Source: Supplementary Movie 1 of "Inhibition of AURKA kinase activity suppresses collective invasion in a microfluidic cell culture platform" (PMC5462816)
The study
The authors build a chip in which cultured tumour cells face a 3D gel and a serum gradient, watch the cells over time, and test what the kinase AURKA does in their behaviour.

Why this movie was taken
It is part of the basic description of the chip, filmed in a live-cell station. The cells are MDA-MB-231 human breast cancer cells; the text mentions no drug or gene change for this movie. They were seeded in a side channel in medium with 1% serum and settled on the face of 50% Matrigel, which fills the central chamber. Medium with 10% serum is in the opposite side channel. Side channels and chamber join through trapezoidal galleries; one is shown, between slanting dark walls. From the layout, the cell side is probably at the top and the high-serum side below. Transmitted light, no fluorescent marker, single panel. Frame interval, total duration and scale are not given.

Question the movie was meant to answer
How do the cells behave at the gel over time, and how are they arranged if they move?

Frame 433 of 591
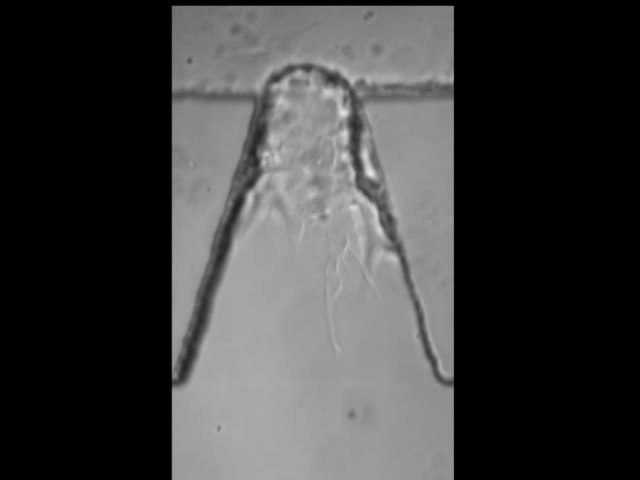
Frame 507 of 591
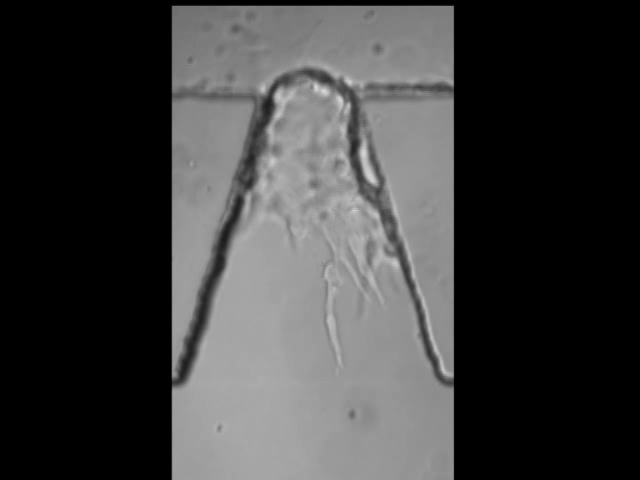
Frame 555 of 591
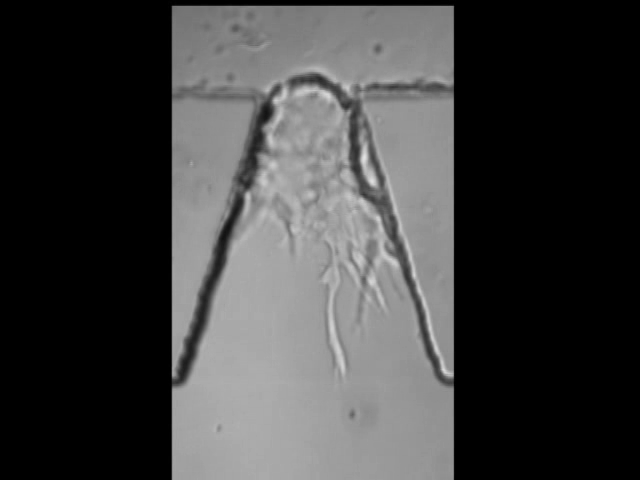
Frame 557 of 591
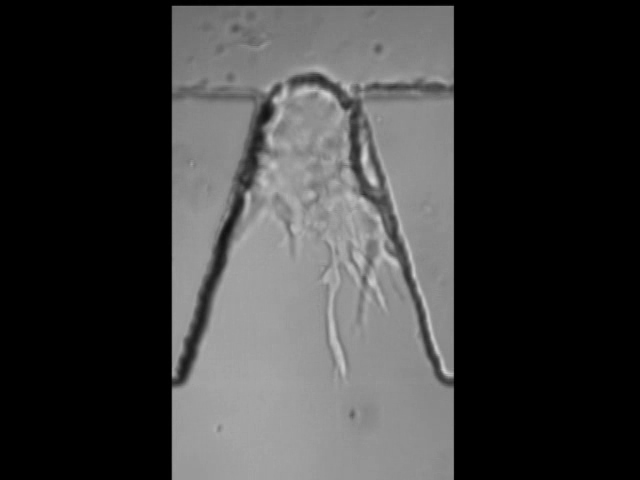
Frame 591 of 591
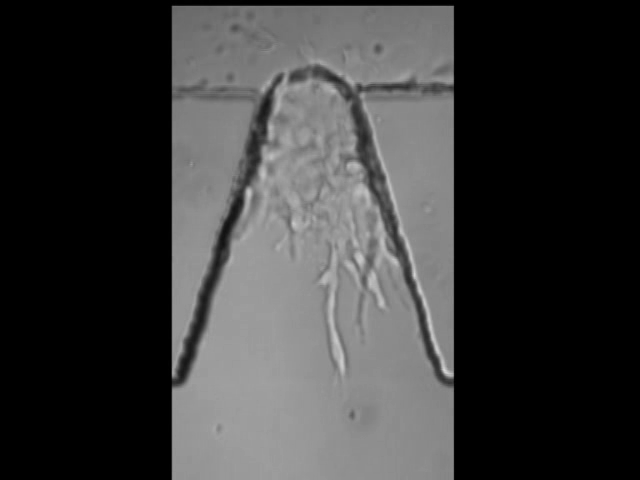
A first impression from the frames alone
The rear mass recoils outward as one event while the leading strand stays anchored. Seen: over the last frames the cap rises, its notch disappears, and the layer beside the leading wall returns until the slit closes. The leading tip does not move back, and the small marks in the gel beyond the gallery stay put, so stage drift is not the cause. Inference: tension across cells and gel in the neck falls, while the front is held by its own adhesions or by gel too far away to feel the release. This would mean front and rear are mechanically decoupled. Gel swelling or a pressure change between channels remains possible. The recording ends before it is clear whether the recoil stops.

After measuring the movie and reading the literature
Rear of invading tumour mass slowly slides back
In one filmed gel-filled funnel, the back of a mass of breast cancer cells slides outwards by about a tenth of the mouth width over roughly the last hour and a half, while the longest leading strand is not pulled back with it; the cause is untested.

What is untested comes first: no force readout, drug, neighbouring gallery or medium log exists for this film, and the event was seen once, in one gallery. Its cause is inference.

The film shows breast cancer cells drawn into the narrow mouth of a gel-filled funnel. For most of it the rear sinks inwards, and from about frame 220-240 a layer stands off the right wall, leaving a clear slit. At the end this reverses. The cap rises about 8 px, a tenth of the mouth width, and the slit is gone by about frame 576. Across the mass 61 of 68 patches moved rearward and none forward, while 7 of 7 fixed patches stayed within 1 px. Wall sharpness is nearly flat. The motion is real.

Two parts of the first reading need narrowing. The motion is not one simultaneous event: 4 of 5 wall-layer patches start (frames 554-563) before all 4 cap patches (569-572), though the upper right layer starts only at 572. And the front is not uniformly held. No right leader (0 of 8) and 1 of 7 strand patches moved rearward, but 3 of 5 left leaders did. The tracker recovers an imposed 8 px shift in all five test patches, so stillness at the front is not blindness, although lengthwise tracking on a smooth strand scatters.

Displacement fades with depth, from about 7 px at the cap to 1.4 px at the base of the leaders on both sides. A continuous soft body would do this, so mechanical decoupling of front and rear is not supported.

The best reading, at about 45%, is partial loss of contractile tension or grip in the neck. Channel-side protrusions could pull the cap; they appear as it rises, but mostly after the wall layers move, and the overall correlation is weak. Swelling would fit the slight forward drift of right leaders but not the wholly rearward mass. A pressure or medium change is not excluded.

All five figures were opened, with S1, S4 and S6. The paper describes only the front. S1 is this same gallery, front outlined, slit still visible at 48 h; matching it by eye puts the recoil at about 1.5 h. The other two movies are fixed samples.

Fluctuating contraction is known for single MDA-MB-231 cells in collagen, and collective oscillation for fibroblast spheroids. What remains is one example in a new geometry, worth a bead experiment across galleries.

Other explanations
1. Outward pull by protrusions on the channel side (about 20%). For: radial streaks appear beyond the cap as it rises (contrast 0.90 at f561 to 1.28 at f591; control 0.73 to 0.83); an earlier strand there coexists with the highest cap and fades as the cap sinks (f501-511). Against: 4 of 5 wall-layer patches move first; overall correlation is weak, r = 0.36.

2. Swelling of the neck by incoming or dividing cells or gel hydration (about 17%). For: the right layer moves outward and rounded cells become visible late; right leaders and strand go slightly forward (up to +3 and +5), which swelling could also give. Against: 0 of 68 patches in the mass moved forward, and 3 of 5 left leaders went rearward.

3. Pressure or medium change, or evaporation (about 15%). Not excluded: no other gallery filmed, no log in Methods. Against: gradual, staggered start; the channel speck is still, though it may be stuck to glass.

4. Stage drift, focus drift or file artefact (about 3%). Against: 7 of 7 fixed patches within 1 px, flat sharpness, smooth motion.

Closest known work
NEAREST OPENED: PMC3316584 (passages). MDA-MB-231 cells contract 3D collagen, and a single invasive cell's strain energy fluctuates by about +/-50%, with local relaxations. Same: cell line and spontaneous contraction changes. Differs: single cells, collagen, beads.

PMC13738475 (opened; only the abstract was available): fibroblast spheroids pull inward collectively, then oscillate about every 30 min. Same: collective contraction and relaxation. Differs: fibroblasts, repeated, faster.

PMC12187822 (search abstract only): microtissues relax under osmotic compression. Differs: imposed stimulus.

PMC5462816 (source, opened): same film, front only.

LEFT AS NEW: one example of a confined invading mass whose rear slides back, graded with depth, without pulling back the long strand. No paper found on this geometry in 9 searches, which is a limited search.

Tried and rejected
Drift and focus: rejected. Tracker blindness at the front: rejected by the synthetic shift, 5 of 5. Threshold slit area: invalid, caught the bright wall edge; replaced by a line profile. Tip-edge row: failed, stuck at limit. Gel-mark and corner patches: unreliable. Right ledge: dropped as control because material on it moved 4.5 px sideways. Slit brightness over f300-440 follows focus, not used. Streaks as the driver: kept as a rival. A check failed and a check stopped partway; tracking was rerun in checks.

